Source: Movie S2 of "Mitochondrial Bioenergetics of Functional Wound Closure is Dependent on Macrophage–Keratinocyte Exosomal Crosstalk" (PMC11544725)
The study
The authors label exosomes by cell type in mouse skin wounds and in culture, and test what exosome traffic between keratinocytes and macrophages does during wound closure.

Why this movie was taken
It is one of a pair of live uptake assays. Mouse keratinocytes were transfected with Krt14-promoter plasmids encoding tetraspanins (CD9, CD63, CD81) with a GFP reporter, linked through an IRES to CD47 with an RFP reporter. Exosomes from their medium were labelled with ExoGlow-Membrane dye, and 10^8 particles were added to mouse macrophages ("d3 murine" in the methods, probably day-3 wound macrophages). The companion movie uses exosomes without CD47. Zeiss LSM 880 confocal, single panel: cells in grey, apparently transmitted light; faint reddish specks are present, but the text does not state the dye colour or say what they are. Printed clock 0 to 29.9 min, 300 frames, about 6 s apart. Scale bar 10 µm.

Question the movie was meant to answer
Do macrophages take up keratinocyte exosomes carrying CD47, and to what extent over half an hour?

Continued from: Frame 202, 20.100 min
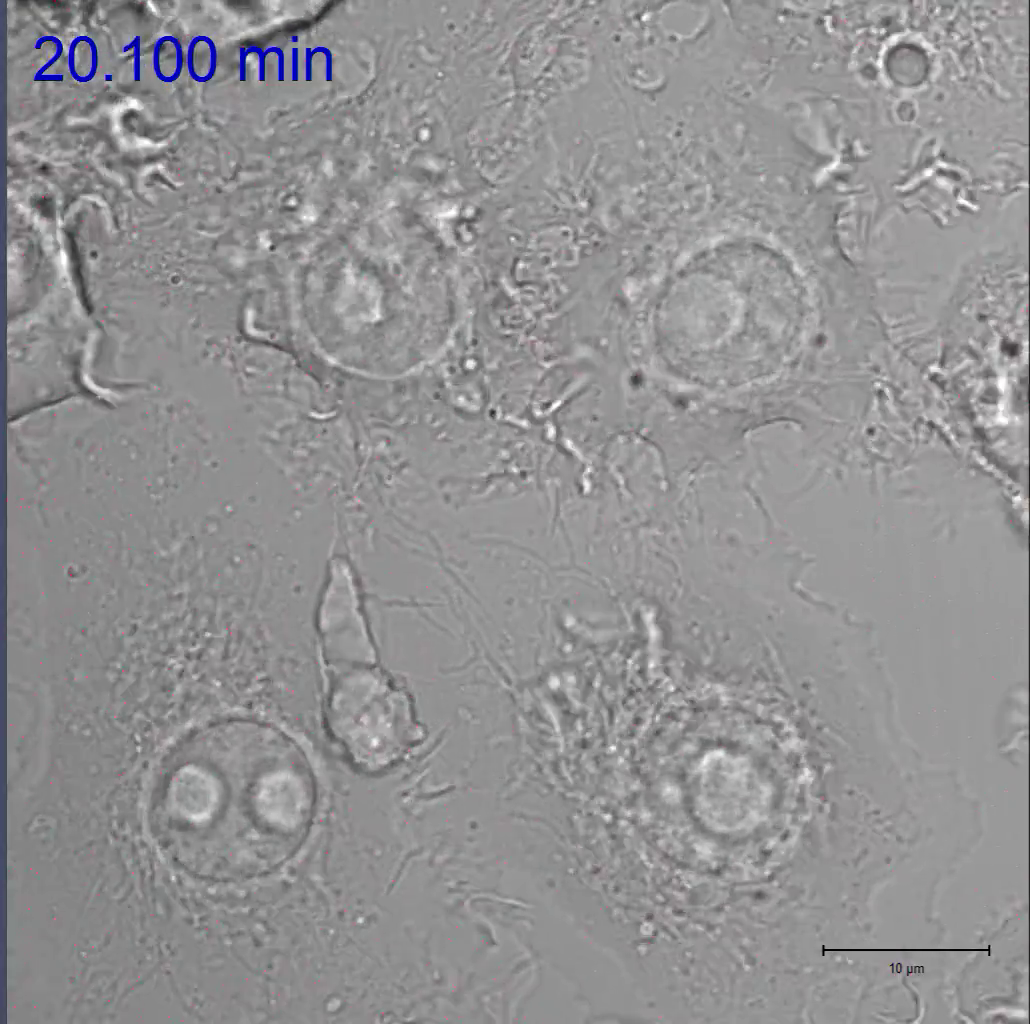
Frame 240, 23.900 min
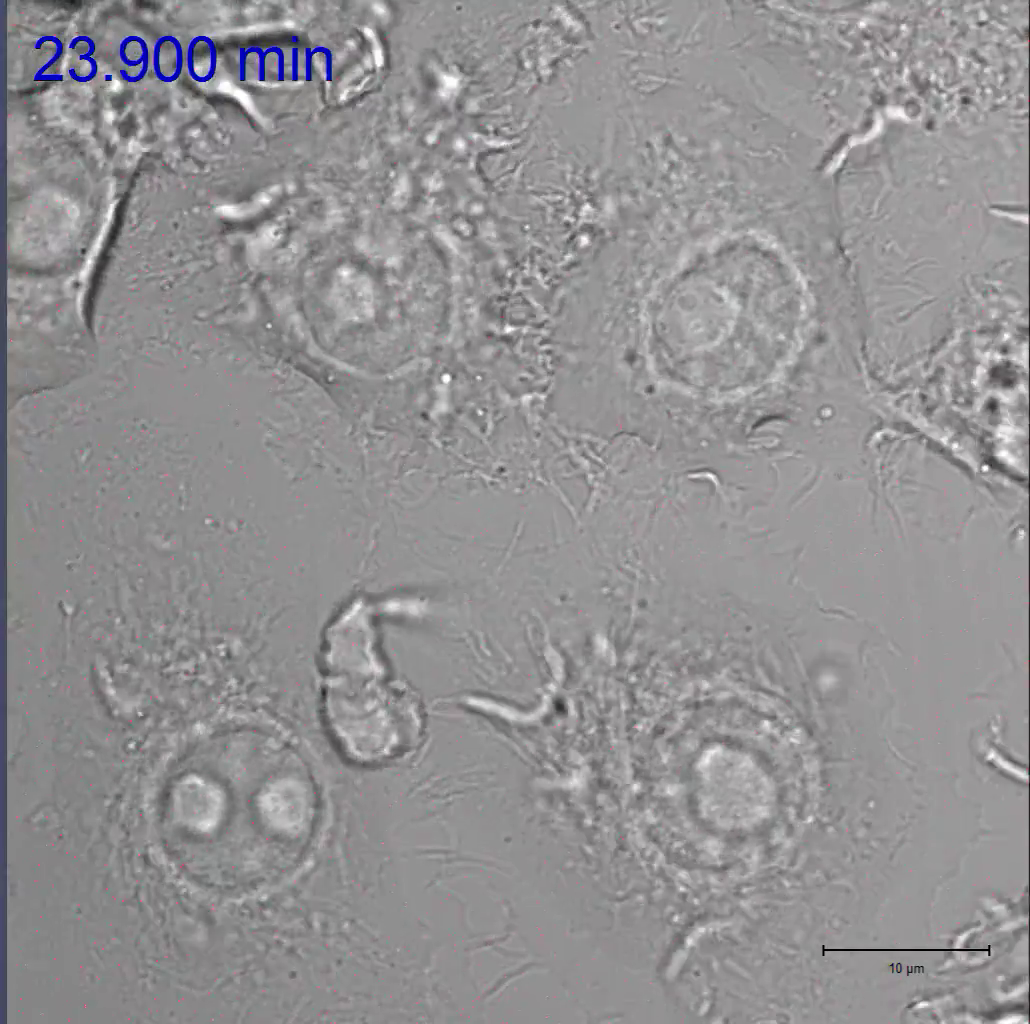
The macrophages keep ruffling, and the best macropinosome candidate now follows a plausible maturation course. The smooth vesicle shrinks steadily, from about 2.8 µm at 20.1 min to 2.0 µm at 22.2 min and 1.3 µm at 23.1 min, then merges into small granules of similar size by about 23.4 min. In other macrophages, macropinosomes shrink as sodium and chloride leave and water follows, which eases the budding of vesicles (PMC9203271). A sharp outline during the decline argues against simple loss of focus and against sudden regurgitation.

The body between the lower cells re-extends toward the upper cell until 22.6 min, then its process folds back and points sideways. The lower right cell raises a fold that by 23.9 min reaches toward this body, joined by a fine strand, probably a retraction fibre or filopodium. This is contact or probing, not engulfment.

The left-edge cell's nucleus shifts about 2-3 µm into view while the upper cell's stays put, and its taut edge swings toward the upper cell, so it is probably advancing.

Specks become somewhat more frequent after about 20 min, but equally over the lower left nucleus, its cytoplasm and nearby bare or thin areas. They also appear over open substrate on the far side. That spread fits rising background, not exosomes entering cells, and the speck-bearing granule near the lower left cell fades by about 22 min.

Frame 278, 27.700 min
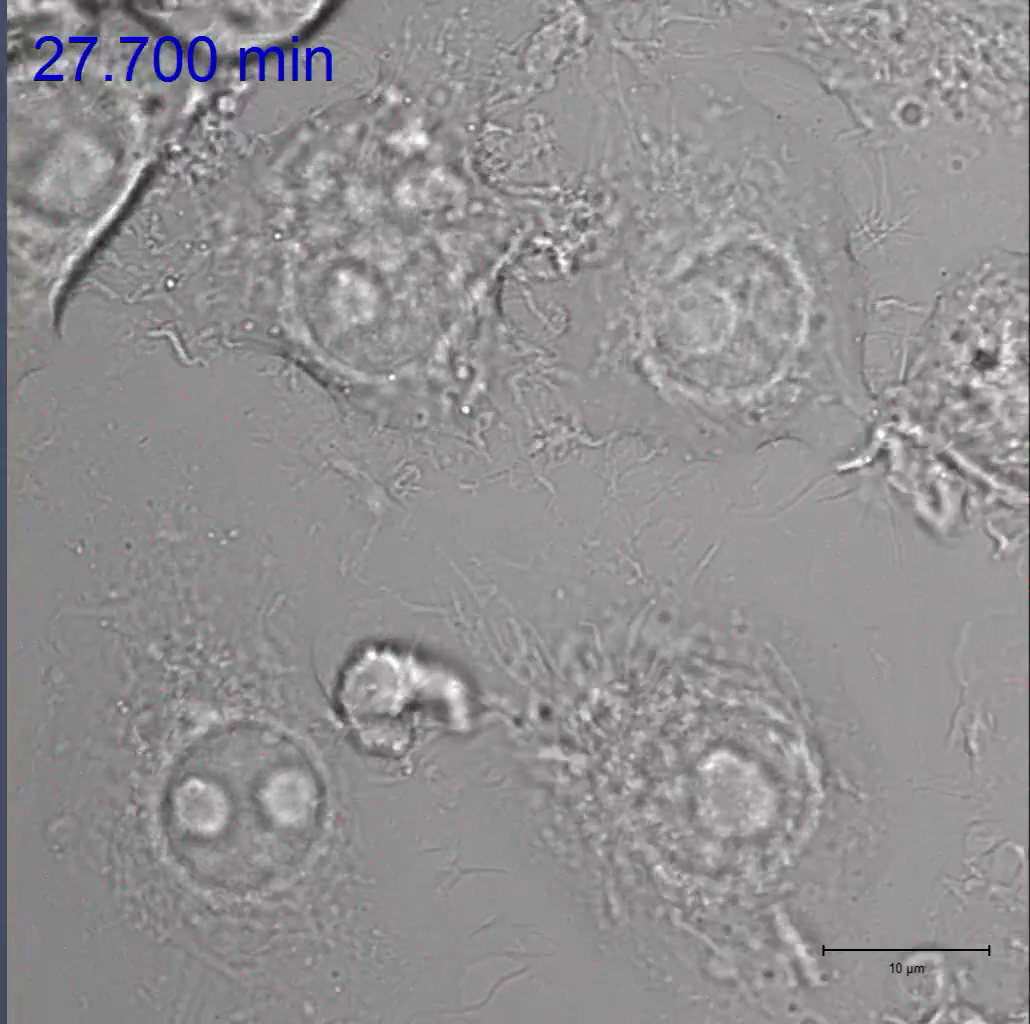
The macrophages are still turning ruffles into probable macropinosomes while neighbouring cells reposition. In the upper right cell, a folded ring standing at 26.0-26.1 min collapses, and by 26.4 min a round vesicle about 1.4 µm wide lies at its site. It then moves nearly 2 µm inward by 27.7 min, while ruffles farther along the margin last until about 27.2 min. This sequence fits cup closure better than chance uncovering, although sealing itself was not resolved. In the lower right cell, the fold that reached toward the body between the lower cells curls into a ring by 24.5 min; a smaller ring lies closer to the nucleus at 25.2 min, then is lost among granules. Two dark, round bodies just under 1 µm wide remain where the fold stood.

The body between the lower cells contracts from about 10 to 7 µm, and its main process swings toward the lower right cell, still linked by a fine strand. Tension could bend it.

The left-edge cell's nucleus shifts another 3 µm, but its taut edge tilts as its lower tip withdraws. This corrects simple advance toward the upper cell: it is probably gliding alongside, retracting its rear.

Specks do not gather in the new vesicle, and the raised background stays as dense over the lower left nucleus as over its cytoplasm, so exosome uptake remains unproven.

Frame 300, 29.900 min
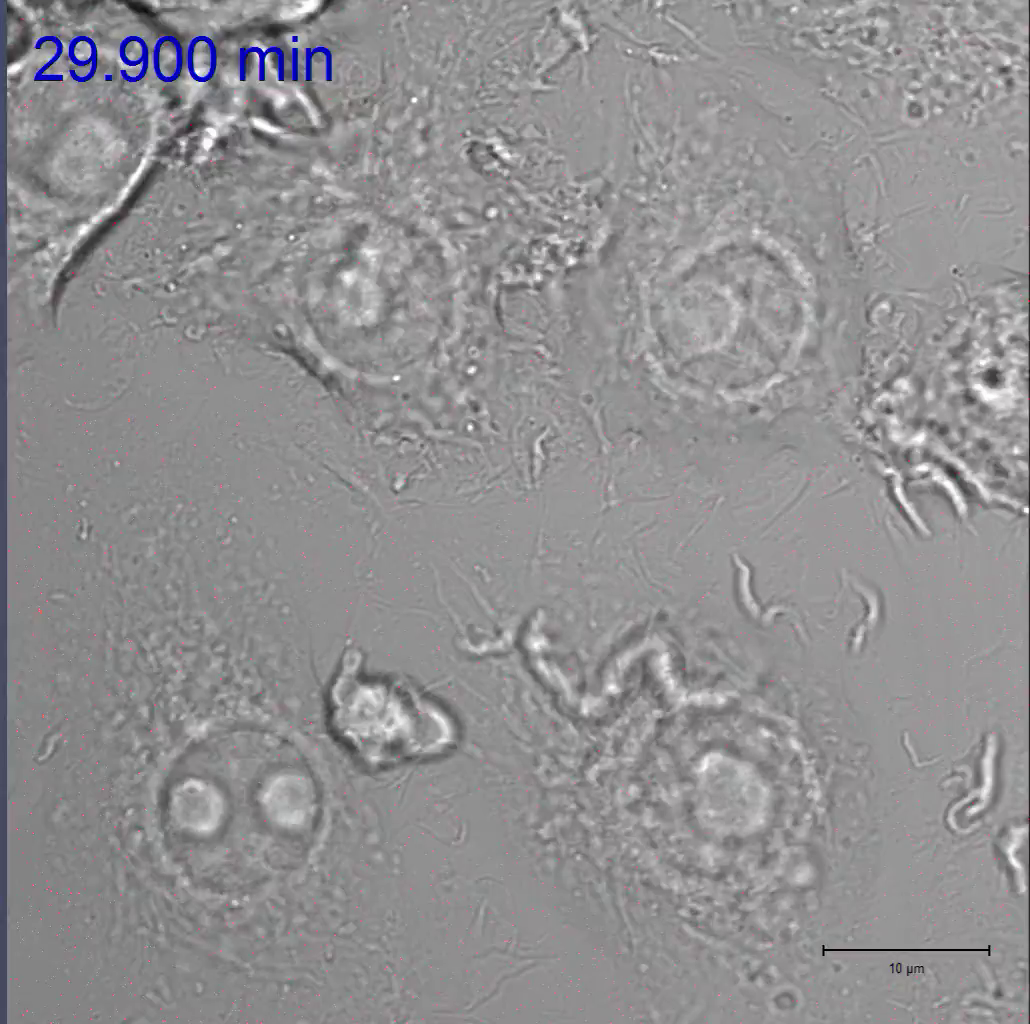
The macrophages end the half hour still ruffling and probably drinking fluid. At the lower right cell's lower margin, a straight fold curls into a hook by 28.4 min, closes into a ring about 3.5 µm across by 28.6 min and compacts. By 29.9 min a rounded, refractile body about 1.5-2 µm wide lies closer to the nucleus, a possible macropinosome, though sealing was not seen. On the opposite side, one fold rises and fades, then a zigzag ruffle more than 15 µm long replaces it. The upper right cell's round vesicle shrinks from roughly 1.3 to 1.0 µm, fitting maturation or defocus.

The body between the lower cells withdraws its process by 28.8 min and the strand is lost; contraction probably released it. A clear flap and small knob then emerge.

Curled folds rise on areas that looked like bare substrate, so some of those areas are probably covered by thin lamella.

No cell margin, contact or perinuclear region has gained lasting signal, so uptake of CD47-bearing exosomes remains undetected. The companion CD47-free exosomes, by contrast, build a strong signal along macrophage edges and contacts within the same half hour, so the assay can reveal exosome membrane on such cells. Active membrane here shows no general shutdown. The contrast fits CD47 restraining binding or uptake, but one field each and unstated detection settings cannot prove it.

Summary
Macrophages sample their surroundings by pushing up actin-driven ruffles. Some ruffles curl into cups that can seal as fluid-filled macropinosomes, while exosomes can also enter by smaller endocytic routes. These cells ruffled from 0 to 29.9 min, remodelling folds within seconds and shifting activity among margins. Early loops were mostly unstable: the best candidate closed by 3.7-3.8 min and had reopened by 4.1 min. Later evidence for macropinocytosis was stronger. Folds moved inward and rings appeared at 10-12.5 min. Then the ring seen at 16.3 min enclosed rounded compartments by 16.6-16.8 min, and a smooth vesicle lay there by 17.1 min. It reached about 3.2 µm, then shrank to about 1.3 µm by 23.1 min, losing over 90% of its volume, and merged into small granules. Another ring gave way to a vesicle at 26.1-26.4 min. The exact moment of sealing was never resolved. Meanwhile a small body between the lower cells repeatedly contracted and extended processes, and some nuclei moved by several micrometres. The cells therefore remained active and probably drank fluid, but the exosome signal did not build up on or in them.

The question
This movie shows no detectable uptake of CD47-bearing exosomes over half an hour. Faint specks were already concentrated in perinuclear cytoplasm in the first frame, then fell more than tenfold around the lower right nucleus by 0.6 min. A patch at one granule in the upper cell stayed level from 0 to about 5 min, and a single dark granule near the lower left cell carried specks from about 13 to 22 min without brightening. After 20 min specks became more frequent, but as much over the lower left nucleus and bare or thin areas as over its cytoplasm, which points to background. The CD47-free companion behaves very differently. Its signal rises from near nothing to outline macrophage edges, processes and cell contacts, and its peak local density at the end is about 17 times that here. The assay can therefore reveal exosome membrane on such cells, and the contrast fits CD47 strongly reducing binding or uptake. In other work, rat macrophages also ingested fewer exosomes carrying extra CD47 (PMC9279928). Limits remain: the dye is unidentified here, one field per condition is shown, matched settings and dose are not documented, single vesicles may be too faint, and zero uptake is not shown. The companion's signal lies mainly at the cell surface, so it may report binding or dye transfer as much as internalisation.

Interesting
1. The lower right macrophage's nucleus moved roughly 8 µm toward its broad lamella by 16.3 min, about 6 µm of it by 8.7 min, then stayed nearly still to 29.9 min. The angular cell's nucleus moved about 4 µm toward the upper cell, and the lower left nucleus wandered about 2 µm and returned. These different directions exclude stage drift and suggest a bout of cell translocation or nuclear repositioning. I am confident of the movement, not its cause. Labelled nuclei, actin and microtubules, with myosin II or dynein inhibition, could separate these.

2. The macrophages' smooth, concave edges at 0 min largely faded by 16.3 min, and thin processes or lamella seem to occupy former gaps, some of them by 3.5 min. The cells may be spreading and relaxing tension, perhaps after handling. I am moderately sure, since focus changed too. A membrane dye, z-stacks and vehicle-only controls would test it.

3. The body between the lower cells contracted and re-extended repeatedly, without being engulfed. It could be a small living cell or a neighbour's protrusion. I am confident it is active but unsure of its identity. Nuclear, membrane and macrophage markers with a viability dye would identify it, and myosin inhibition would test contraction.

